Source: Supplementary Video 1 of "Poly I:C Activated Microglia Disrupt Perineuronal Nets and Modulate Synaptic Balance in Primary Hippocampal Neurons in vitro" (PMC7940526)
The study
The authors grow primary cortical microglia from postnatal day 1–3 wild-type SV129 mice, stimulate them with Poly I:C (a synthetic double-stranded RNA that acts through toll-like receptor 3), collect the conditioned medium, and test what it does to perineuronal nets, synapses and electrical activity in cultured mouse hippocampal neurons.

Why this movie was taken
It is part of the basic description of the microglia cultures, before the treatment experiments. The microglia were shaken off mixed cortical glial cultures, grown on a poly-D-lysine coating for 2 days in vitro, then filmed by video microscopy for 72 h. The caption mentions no Poly I:C, so the cells are probably untreated, but this is not stated. Single greyscale panel, no fluorescent label; it looks like phase contrast, though the mode is not given for the movie. Red dots are marks added by the authors to point out events, not a stain. Frame interval and scale are not stated; no clock or scale bar is visible in the first and last frames.

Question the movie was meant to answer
What do the cultured cells look like, and how do they behave towards their surroundings over three days?

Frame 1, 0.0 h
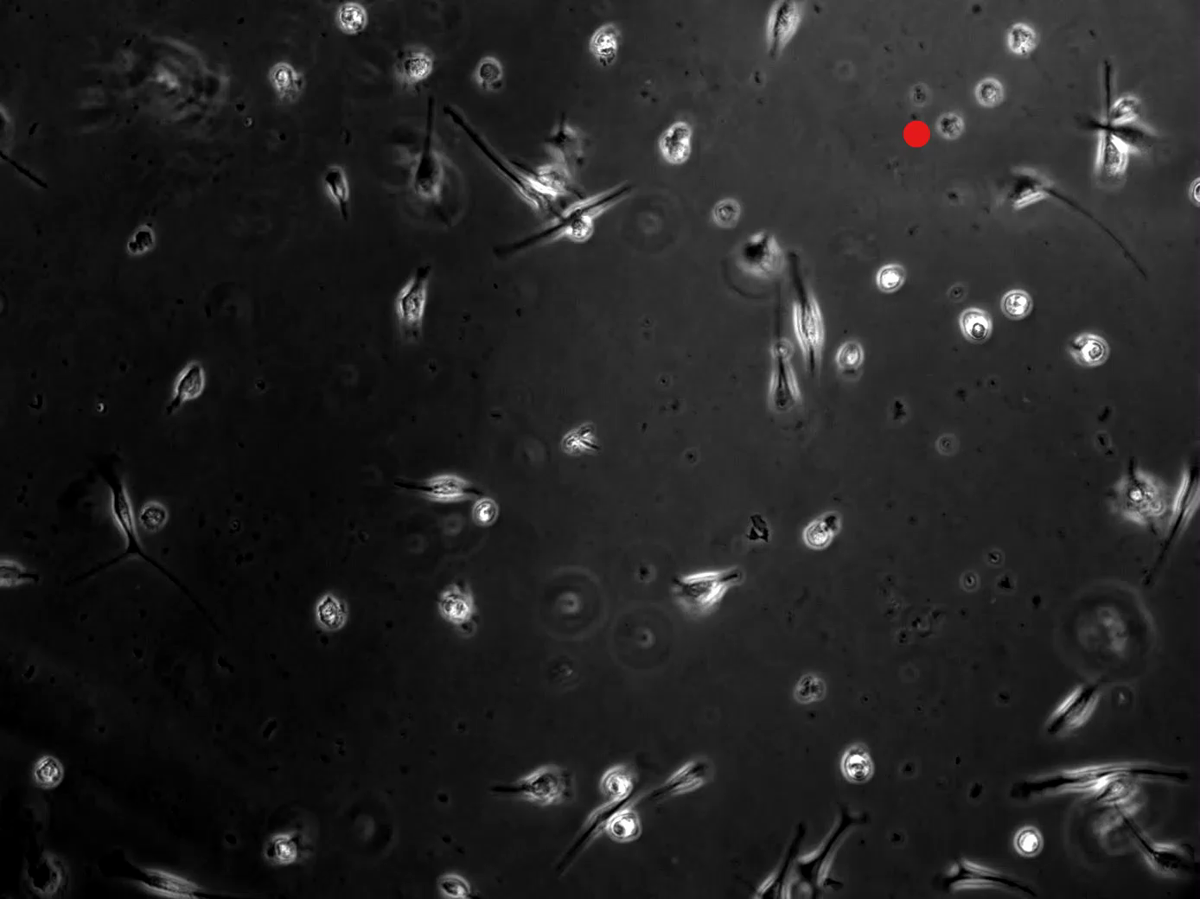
These are microglia, the brain's resident macrophages, shaken off a mixed glial culture and now two days on poly-D-lysine without neurons or an astrocyte layer beneath them. In the brain, microglia extend and retract actin-driven processes to survey tissue, and they clear dead cells and debris by phagocytosis. Survival depends on signals through the CSF1 receptor, which astrocytes and neurons help supply, so a purified culture tests the cells under some deprivation. The film asks what the cells do on their own over three days: whether they migrate, change shape, divide, contact one another or engulf material.

At the start the population is sparse and mixed in shape. Many cells are spindle-like with one or two stiff-looking processes, and one has three thin arms, so these have adhered and polarised along the substrate. Others are compact and round, strongly refractile in what looks like phase contrast; they could be weakly attached, preparing to divide or dying, and a still image cannot separate these. Some round cells touch elongated ones, but contact alone does not show engulfment. Small dark fragments lie between the cells, potential targets for phagocytosis. The authors' dot marks a small, granular round body, possibly a dying cell, whose fate is not yet shown.

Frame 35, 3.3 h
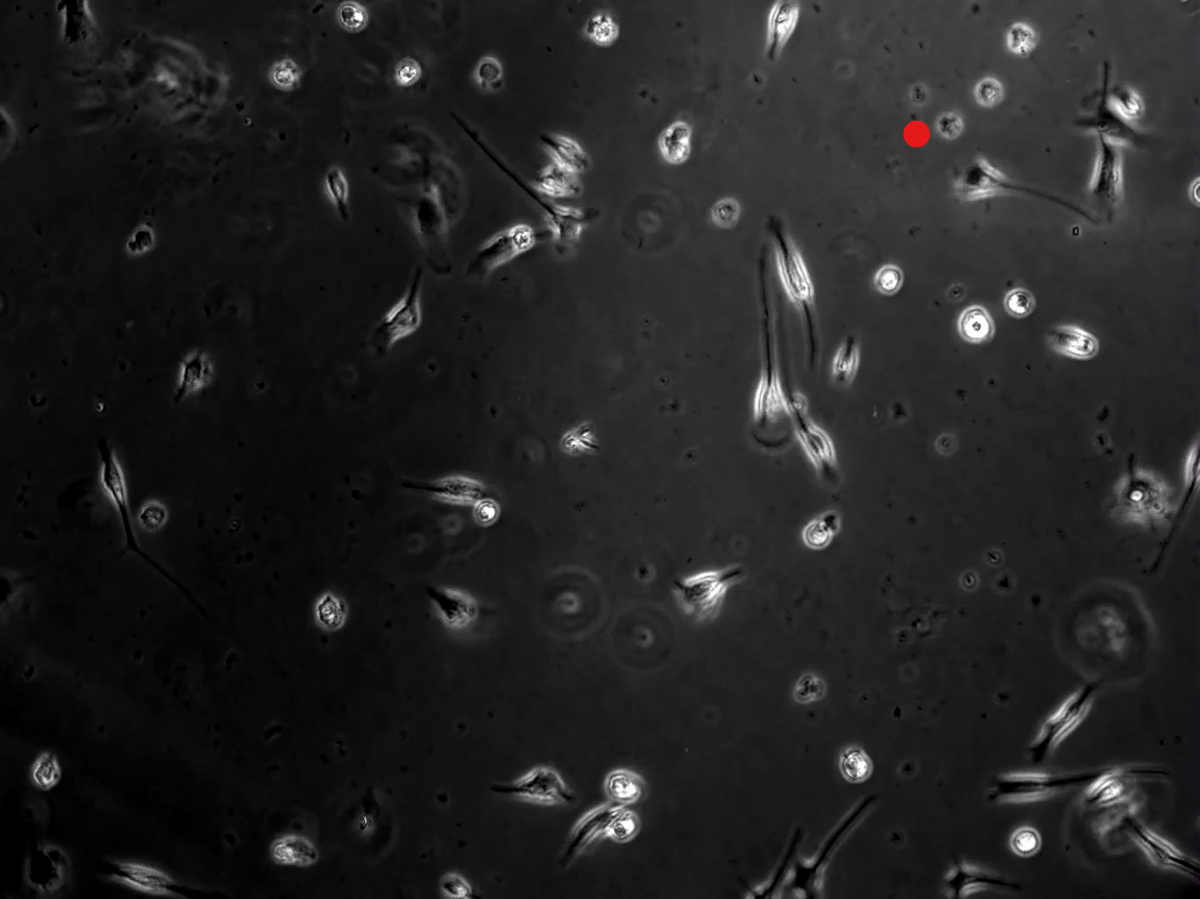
The elongated microglia are crawling by a lamellipodium-led cycle. The broad, flattened cell near the centre keeps a curved, thin leading edge and travels several body widths. Its body narrows behind the front and, by 2.7–3.3 h, it trails a long tail, so the front advances faster than the rear detaches. Arp2/3-driven actin branching probably pushes that edge, while myosin II contraction draws in the rear.

The three-armed cell withdraws one arm and becomes bipolar, so arms are temporary. Another cell pulls back its long process and shifts with a round body still attached, which shows adhesion but not engulfment. At least two compact cells elongate, so roundness alone does not mean death. Many other round cells stay put, and the dotted body is unchanged.

A dark fragment near the centre is gone by 0.4 h with no cell reaching it, so it probably drifted off rather than being eaten; loose debris can vanish here without phagocytosis.

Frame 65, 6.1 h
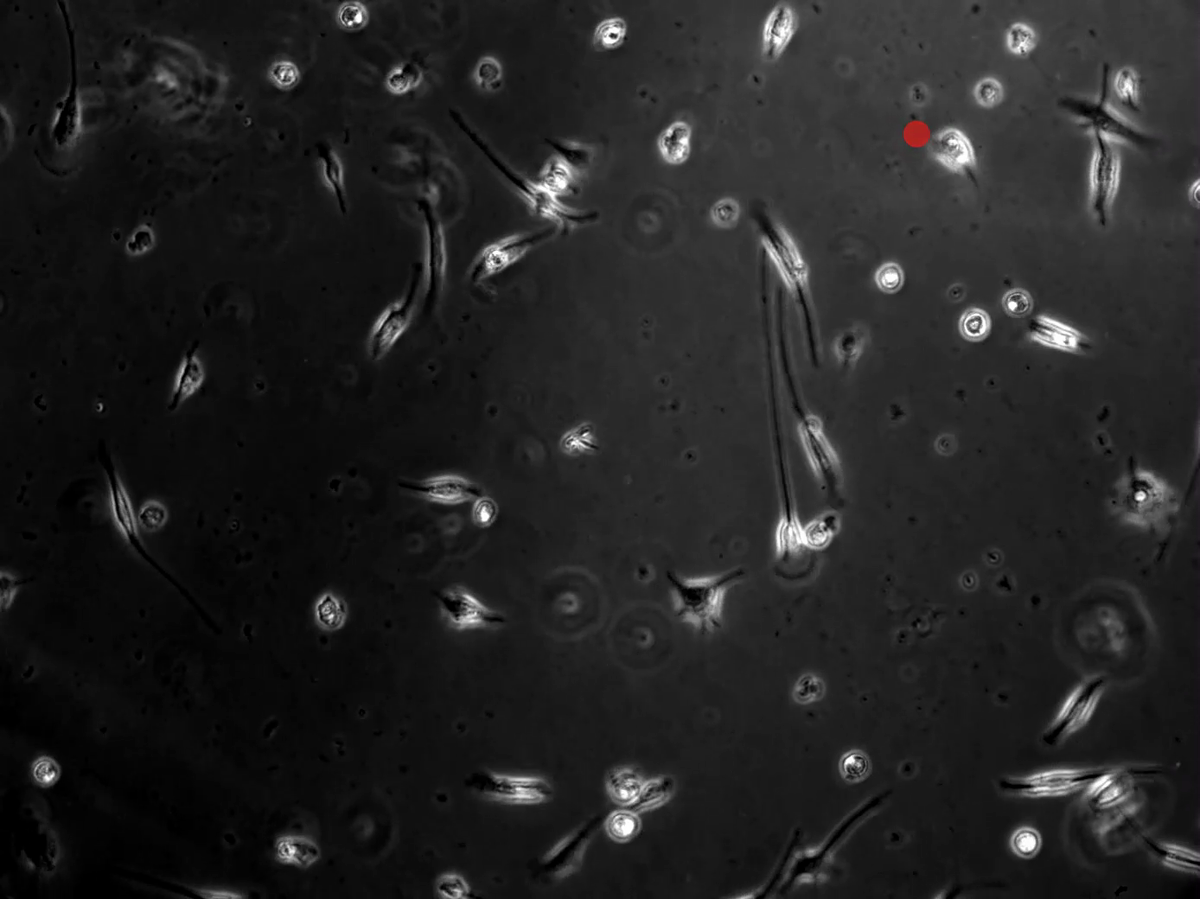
A microglial cell reaches the marked granular body and appears to engulf it, the first good evidence of phagocytosis here. The cell approaches broad end first, its tail reaching back toward a neighbour, then frees and shortens that tail. It touches the body at about 5.2 h and covers it by 5.7 h. At 6.1 h no separate body remains, and the cell is compact and bright with granular contents and a short tail. A flat view cannot fully exclude the cell lying on top.

Probably the body is dying and exposes phosphatidylserine, read by receptors such as MerTK or TREM2, and actin then closes a phagocytic cup. The approach could be chemotaxis or chance; one track cannot decide. Two nearby round bodies stay untouched.

The lamellipodial cell keeps advancing, drawing its tail still longer, and now touches a refractile cell without engulfing it. Another compact cell stretches into a spindle.

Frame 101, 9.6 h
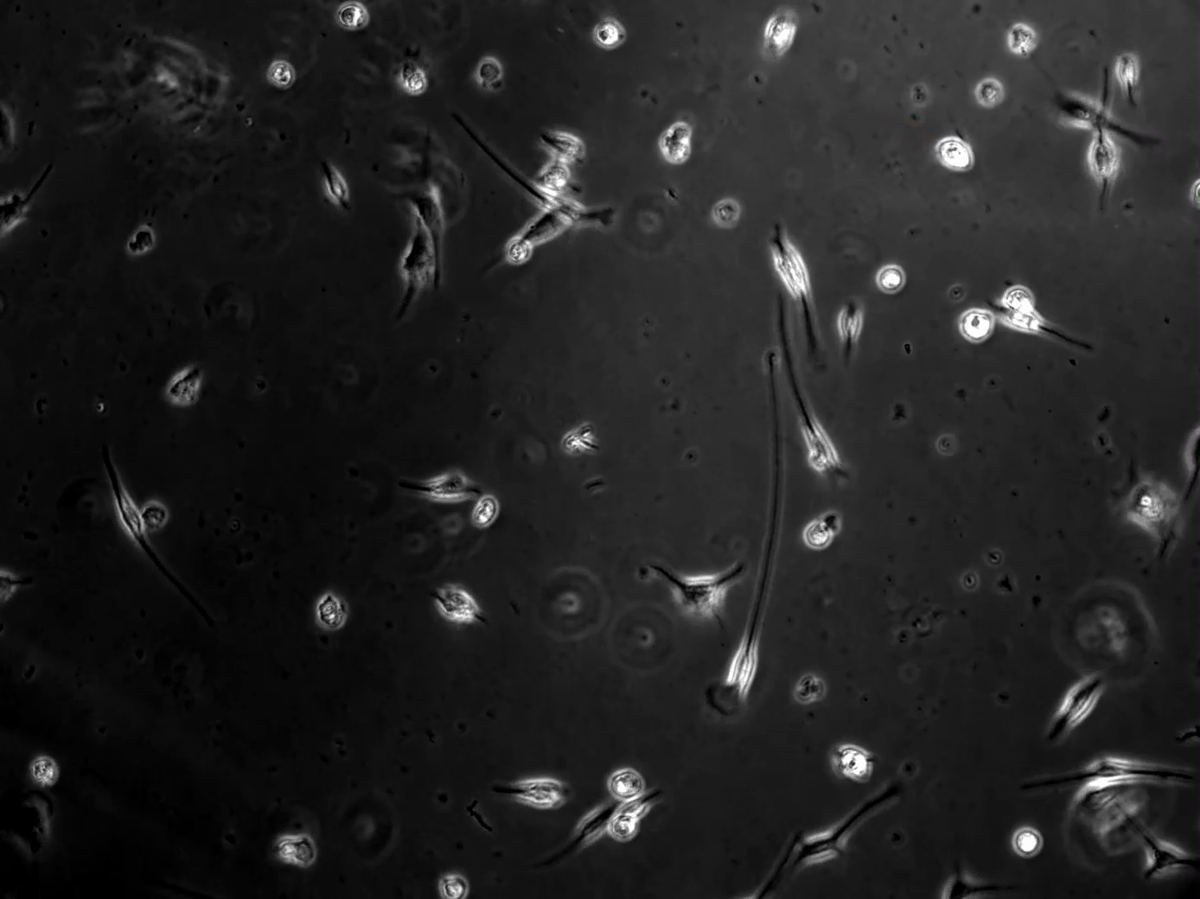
Having apparently engulfed the marked body, the microglia stops travelling and rounds up: it loses its short tail and is a smooth, bright oval by 9.6 h, with no separate body re-emerging. That strengthens the uptake reading. It may be digesting cargo in acidifying phagolysosomes, but rounding could also precede division or death.

The lamellipodial cell now moves in balance. Its tail tip comes free from beside the upper neighbour and follows the front by a similar distance, so the cell keeps roughly its length instead of stretching. Rear adhesions are probably now releasing as fast as new ones form, with myosin II contraction pulling the tail in. It leaves the refractile cell behind intact, so contact does not by itself trigger engulfment.

Below the phagocyte, a spindle cell moves against one of a separate pair of round bodies while trailing a process. The body is still distinct, so this is not yet uptake. The two round bodies nearest the phagocyte remain untouched. Elsewhere, a small granular cell has become a spindle.

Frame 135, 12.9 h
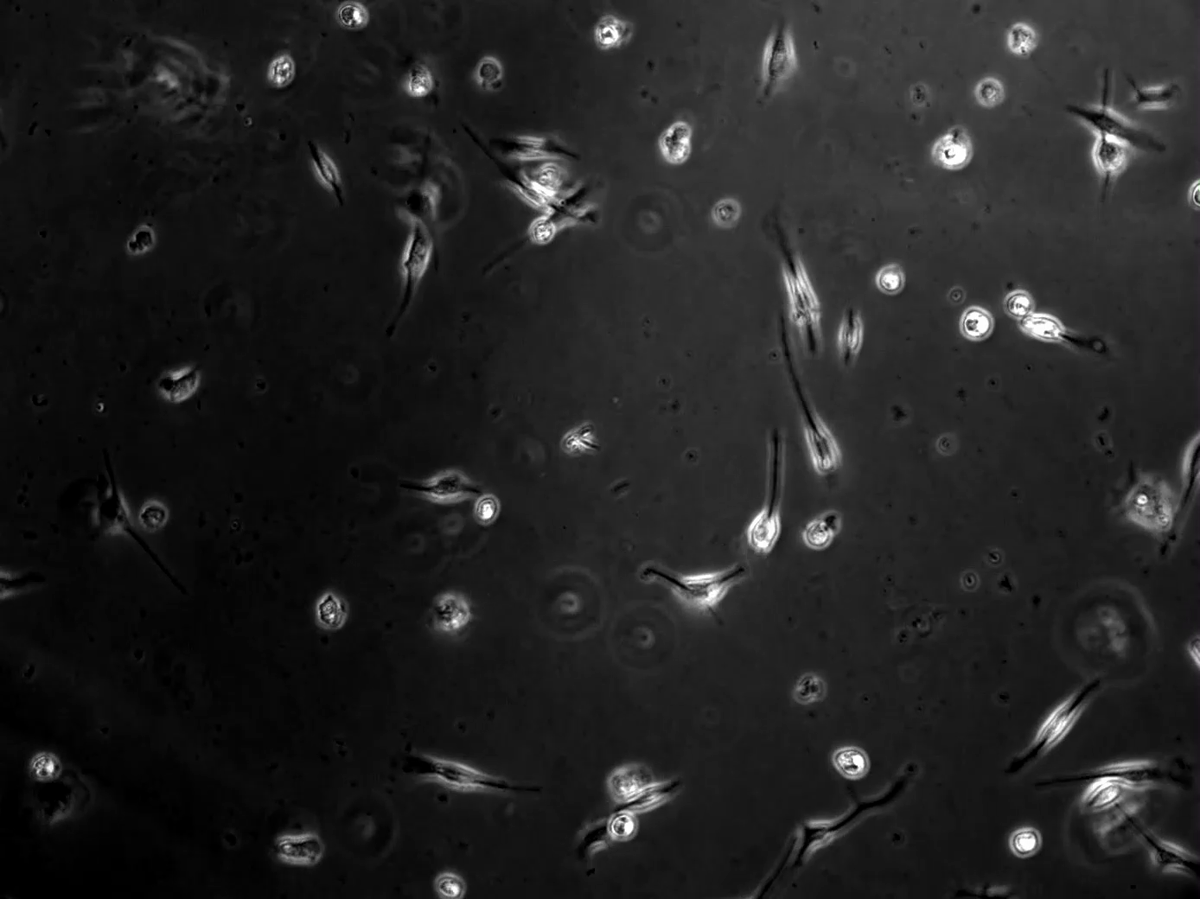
The lamellipodial microglia loses its polarity and reverses. Its thin leading edge disappears by 10.7 h and the body rounds up. Between 10.7 and 11.8 h, the body draws back along its own tail while the tail tip pulls in, sharply shortening the cell. It brushes the arm of a winged, two-armed neighbour, then moves away, now led by the former tail side. Probably Rac-driven actin branching at the old front collapsed and Rho/myosin II contraction took over. The edge vanished before that contact, so the contact did not trigger the switch.

The spindle cell overlapping a round body does not eat it: their outlines merge for a time, but by 12.9 h the body is distinct again and the cell has slid off along its former trailing process. Overlap can therefore mimic uptake, a caution for the earlier apparent engulfment. The cell that lost its third arm earlier likewise draws away from the round body at its side, spreading a thin sheet on the opposite side.

Shape change runs both ways: the bright oval cell at the upper edge stretches into a spindle, while a tapered cell rounds up.

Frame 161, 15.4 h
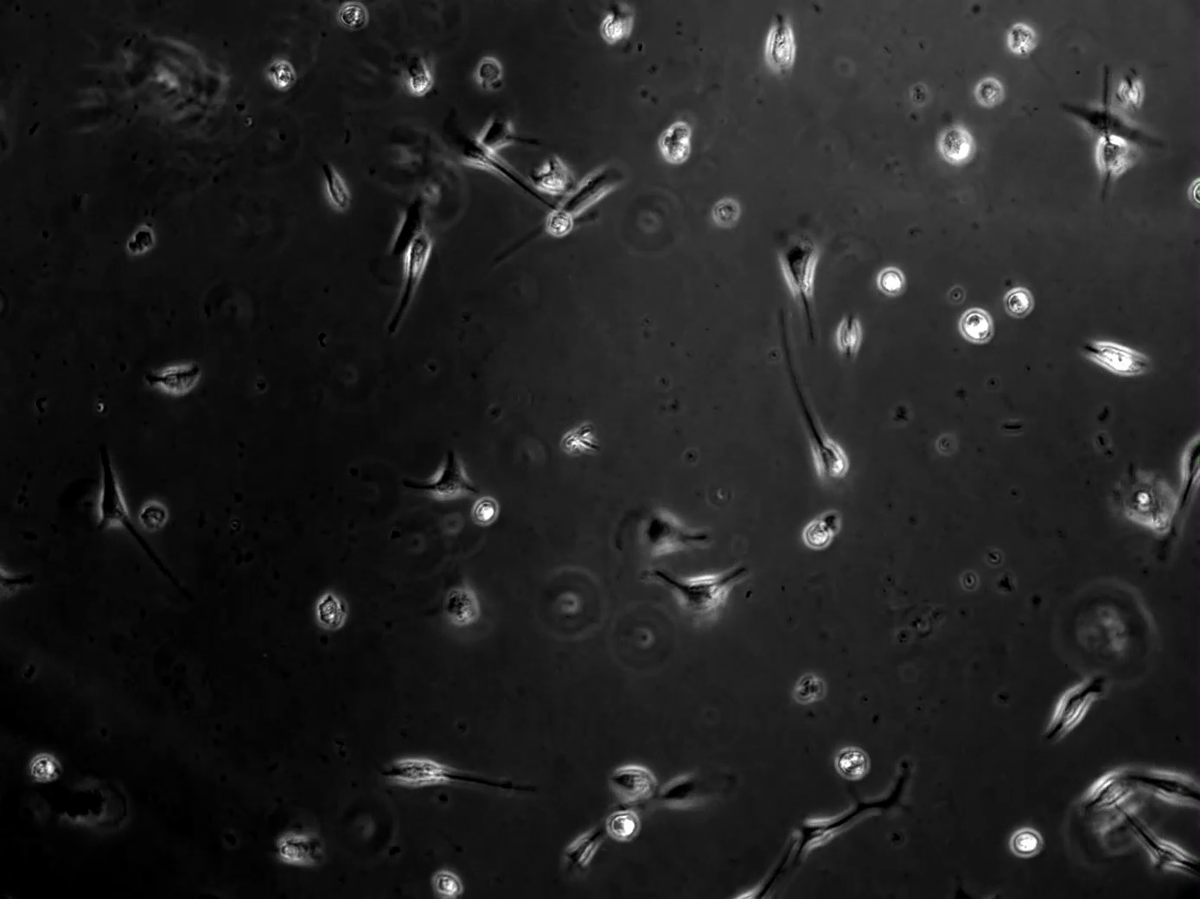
Several microglia are rebuilding their leading edges, and steering follows from where the new edge forms. The compact, tailed cell near the centre spreads into a thin sheet from about 13.2 h and crawls past its winged neighbour. Its tail swings round behind it and shortens by 15.4 h, so it turns by advancing a broad front, probably through local Rac/Arp2/3 actin assembly, while the rear is pulled in. A spindle cell above shows a cycle of the same process: its thin fan collapses by 14.1 h, then a new one opens at the same end. The long-tailed cell below it makes little headway, perhaps because its tail remains anchored.

To one side, a spindle cell leaves the intact round cell it touched, withdraws its process, moves off while compact, then elongates again. Again, contact does not lead to uptake.

Between two round bodies at the lower edge, an apparently single spindle resolves into two separating cells. This is not division: two spindles were already separate there at 0.0 h and again at 6.1 h, so they had overlapped and are now parting.

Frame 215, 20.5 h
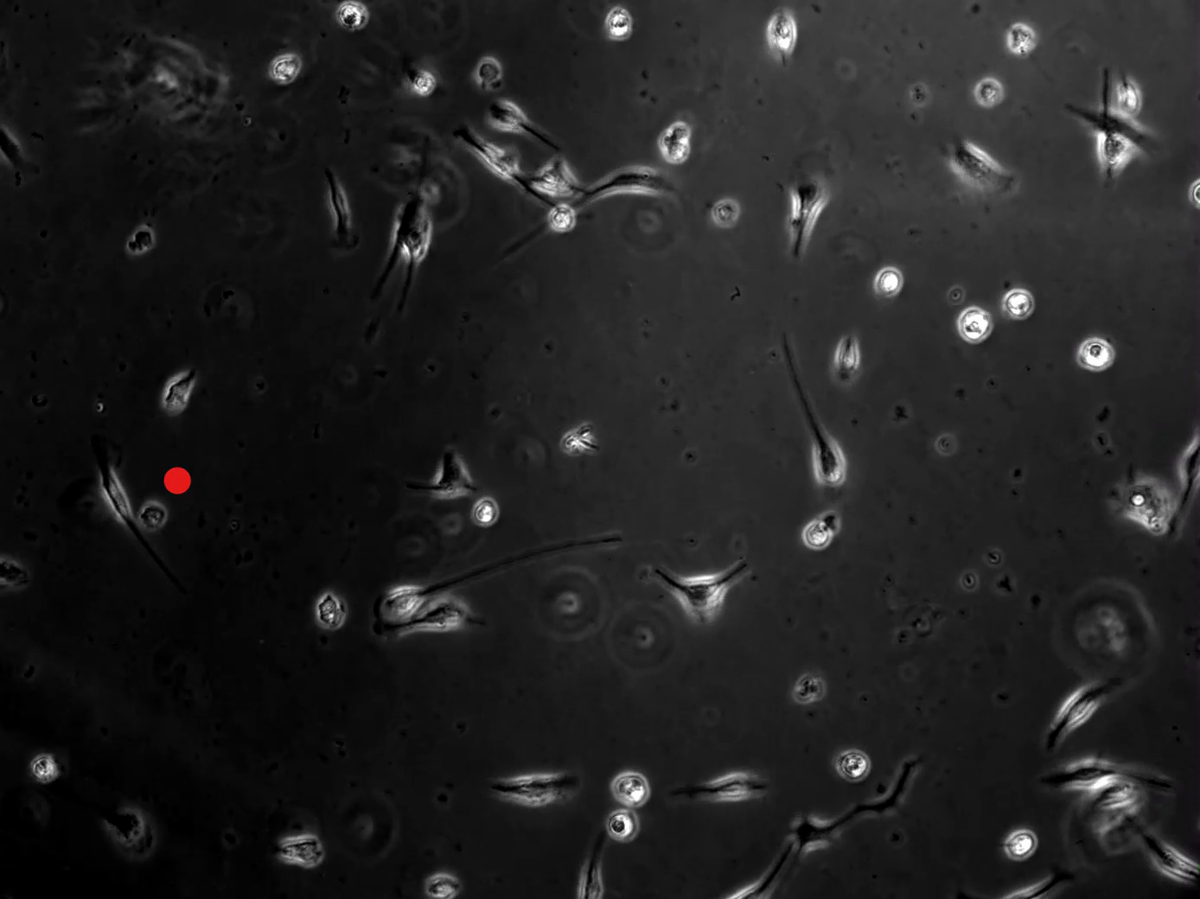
The central microglia uncouples its front from its rear, in a stick-slip cycle. Its thin leading edge advances steadily away from the winged neighbour, while the tail tip holds almost still and the tail is drawn into a long, thin thread. From about 19.3 h the tip comes loose and follows several times faster, so the thread shortens. Probably adhesions at the tip resist actin-driven advance until tension and myosin II contraction free them.

The cell passes an intact round body, then meets a granular microglia. That neighbour stretches out alongside it by 20.5 h; contact may have prompted this, but both remain distinct.

The first presumed phagocyte ends its long rounded phase. It flattens by 16.5 h and by 19.6 h is elongated with a thin front, still beside the place of its meal and with no body released. Its rounding was therefore neither division nor death, which fits digestion followed by recovery.

Near the lower edge, another microglia moves its body into its own long process, so a thin extension can be a leading arm as well as a tail.

The authors' new dot lies near a spindle cell touching a round body. That body is still separate, so no uptake is shown yet.

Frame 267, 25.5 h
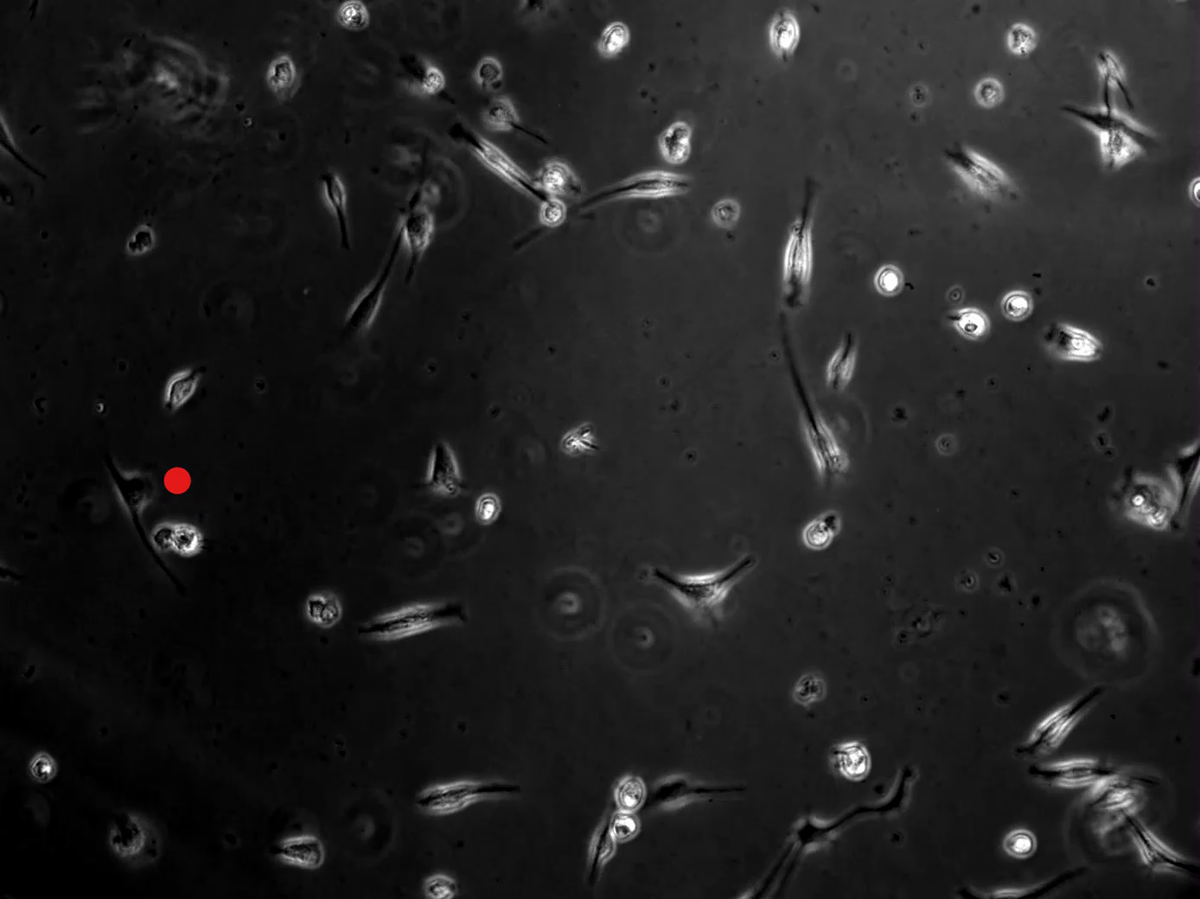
A travelling microglia reaches the second marked body and is probably beginning to engulf it; the spindle cell that had touched that body for hours did not take it up. The central cell first brushes past a granular round cell and leaves it intact. Its long tail shortens through 22.2 h and is gone by 23.0 h, so rear adhesions release quickly. The now compact cell advances broad front first with a new short tail, arriving beside the body at 24.7 h. By 25.5 h the body is missing from its former place and the cell is bright and two-lobed, with a granular lobe that may be the captured body. A phagocytic cup is likely, but pushing or overlap remains possible.

Sparing one round cell but not the next suggests selection by surface "eat-me" signals, though this is untested here. The cell's fairly direct path fits chemotaxis, but also persistent crawling.

Elsewhere, another bright round cell stretches into a spindle.

